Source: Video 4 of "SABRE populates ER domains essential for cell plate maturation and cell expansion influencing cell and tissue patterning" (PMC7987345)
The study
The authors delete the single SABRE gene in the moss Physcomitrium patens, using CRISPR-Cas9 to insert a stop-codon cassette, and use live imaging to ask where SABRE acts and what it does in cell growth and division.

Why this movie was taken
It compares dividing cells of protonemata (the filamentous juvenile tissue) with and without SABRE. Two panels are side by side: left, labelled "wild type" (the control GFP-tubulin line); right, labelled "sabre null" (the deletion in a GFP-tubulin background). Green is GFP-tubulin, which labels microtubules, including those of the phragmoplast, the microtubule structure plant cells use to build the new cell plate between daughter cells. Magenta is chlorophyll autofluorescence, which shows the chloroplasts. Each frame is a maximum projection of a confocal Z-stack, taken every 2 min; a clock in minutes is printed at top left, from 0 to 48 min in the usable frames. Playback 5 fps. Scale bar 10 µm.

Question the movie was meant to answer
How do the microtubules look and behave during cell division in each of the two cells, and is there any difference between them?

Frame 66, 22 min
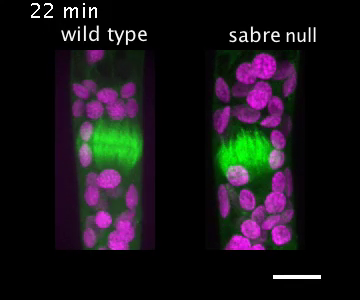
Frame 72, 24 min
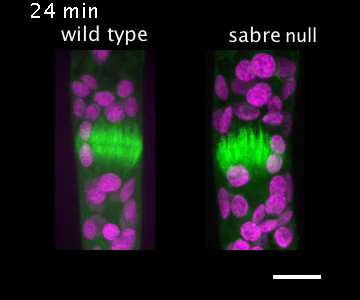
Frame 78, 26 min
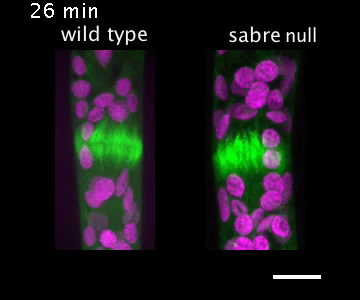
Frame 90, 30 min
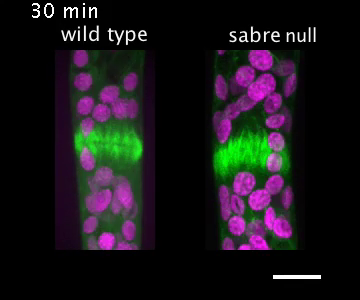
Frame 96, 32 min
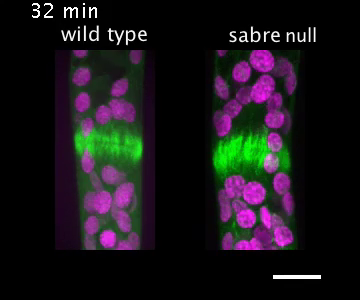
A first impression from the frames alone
The sabre null phragmoplast spans the cell but is not dismantled by 48 min. Seen: both arrays widen at a similar pace and reach the side walls within a few minutes of each other. Wild type then loses tubulin, first from the middle and last from the flanks, and its array is gone by 48 min. The null array is still dense, with little loss of total signal. Known: in plants, phragmoplast microtubules normally disassemble where the plate has formed and assemble at the rim. Inference: expansion and disassembly may be separable, and SABRE may be needed for the signal or machinery that starts clearing, perhaps a maturing plate. Only one cell of each was filmed, and the movie ends before showing whether clearing is delayed or fails.

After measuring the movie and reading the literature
Moss cells without SABRE clear division scaffold late
In the one filmed moss cell lacking the SABRE gene, the microtubule scaffold that builds the new wall spreads on time but is still standing when the one normal cell has taken its own down, which is exactly what the source paper reports for ten cells of each kind.

When a moss filament cell divides, a disk of microtubules, the phragmoplast, spreads to the side walls, builds a cell plate and is taken down. The first reader noted that the sabre null disk reaches the walls on time but is not dismantled by 48 min.

What cannot be tested here comes first. Cause is out of reach: no file blocks plate maturation, changes the light dose or follows a healthy null cell to clearing. And this movie has one cell of each kind. Counted from disk formation at 12 min, the null cell is watched for 36 min, inside the paper's control range of 28-50 min. The pair alone cannot prove a delay.

What is seen is sound. Both arrays widen together (12.7 and 12.5 um at 20 min) and level off near 30 min. They shorten together until 30 min, then part. At four thresholds the wild-type array falls below half its peak share of signal at 28-44 min; the null array does so only at the strictest, at 48 min. The wild-type array is not visible at 46-48 min, the null one is. Null nevertheless loses 30-50% of its peak share, so 'little loss' is too strong.

One of my own measurements failed on checking. I had found that the null middle never becomes thinner than its flanks. With full cell width, the middle is slightly thinner than the left flank from 36 min, and the right flank is hidden by chloroplasts. Clearing from the middle is weak in null, not absent.

Other movies fit within limits. Two of two SABRE-expressing cells in Video 7 have lost the array by about 30 min. One failing null cell in Video 12 keeps a dense array for over an hour, then fragments. It is a poor timing test, because a wild-type array in Fig 7C lasts to 200 min.

This is the stated point of the movie. Its title names the delay, Fig 3A shows the same cells, and the text counts ten of ten controls cleared by 50 min and ten of ten nulls not. The paper also covers the proposed cause: similar microtubule turnover, normal membrane arrival and late callose. It suggests microtubules may be kept to support a weak plate, which differs from SABRE supplying a clearing signal. Neither is tested causally, so the interpretation is partly supported.

Late clearing is also known in Arabidopsis Aurora and katanin mutants, which additionally expand slowly. Nothing of substance is left as new, and I score it low.

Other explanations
1. Ordinary cell-to-cell variation, about 0.1. For: one cell each, 36 min is inside the control range. Against: non-overlapping 10 v 10 in the paper, with no plot or per-cell times shown.
2. Cell size or stage, about 0.05 here. For: a wild-type array in Fig 7C is still bright at 200 min and gone at 240. Against: these two filaments are 14.4 and 16 um wide and reach the wall within about 2-4 min of each other. It makes Videos 12 and 14 poor timing tests.
3. Display scaling, saturation, frozen frames, <0.03. Against: both panels keep changing, few saturated pixels, result holds at four thresholds. For: wild-type brightness does drift.
4. Phototoxic stall, about 0.05. Untested; same sampling in both panels, wild type clears.
5. As cause of the delay, intrinsic microtubule stabilisation, about 0.15. Against: FRAP similar and cortical microtubules not grossly altered; but FRAP was interpreted for expansion, not for overdue clearing.

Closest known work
PMC7987345 (opened; the source): same two cells, same result, same maturation framing. Nothing of substance is left as new.
PMC11074315 (passages opened; Arabidopsis alpha-Aurora, 2024): array stays belatedly a solid disk and lasts 35 v about 20 min; differs in that expansion is also slow and MAP65-3 turnover is the cause.
PMC7866812 (passages opened; katanin fra2, 2021): phragmoplast microtubules persist in post-cytokinetic cells, callose low; differs in that expansion is delayed and the microtubule machinery is the primary defect.
PMC10355833 (abstract only; SAC9): links plate membrane identity with MAP65-3 at the leading zone.
PMC7647083 (abstract only; endosidin-7): blocks callose and arrests late cytokinesis.

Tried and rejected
A check geometry failed (scale bar read as zero); redone in a check. A check cytoplasm estimates included outside pixels and its signal ratios are discarded; its late wild-type heights and areas are threshold leakage. A check centre/flank ratios used columns that missed the flanks; the claim that the null ratio never falls below 1 is withdrawn after a check. Video 14 viewed, not quantified. Video 9 has no microtubule channel.

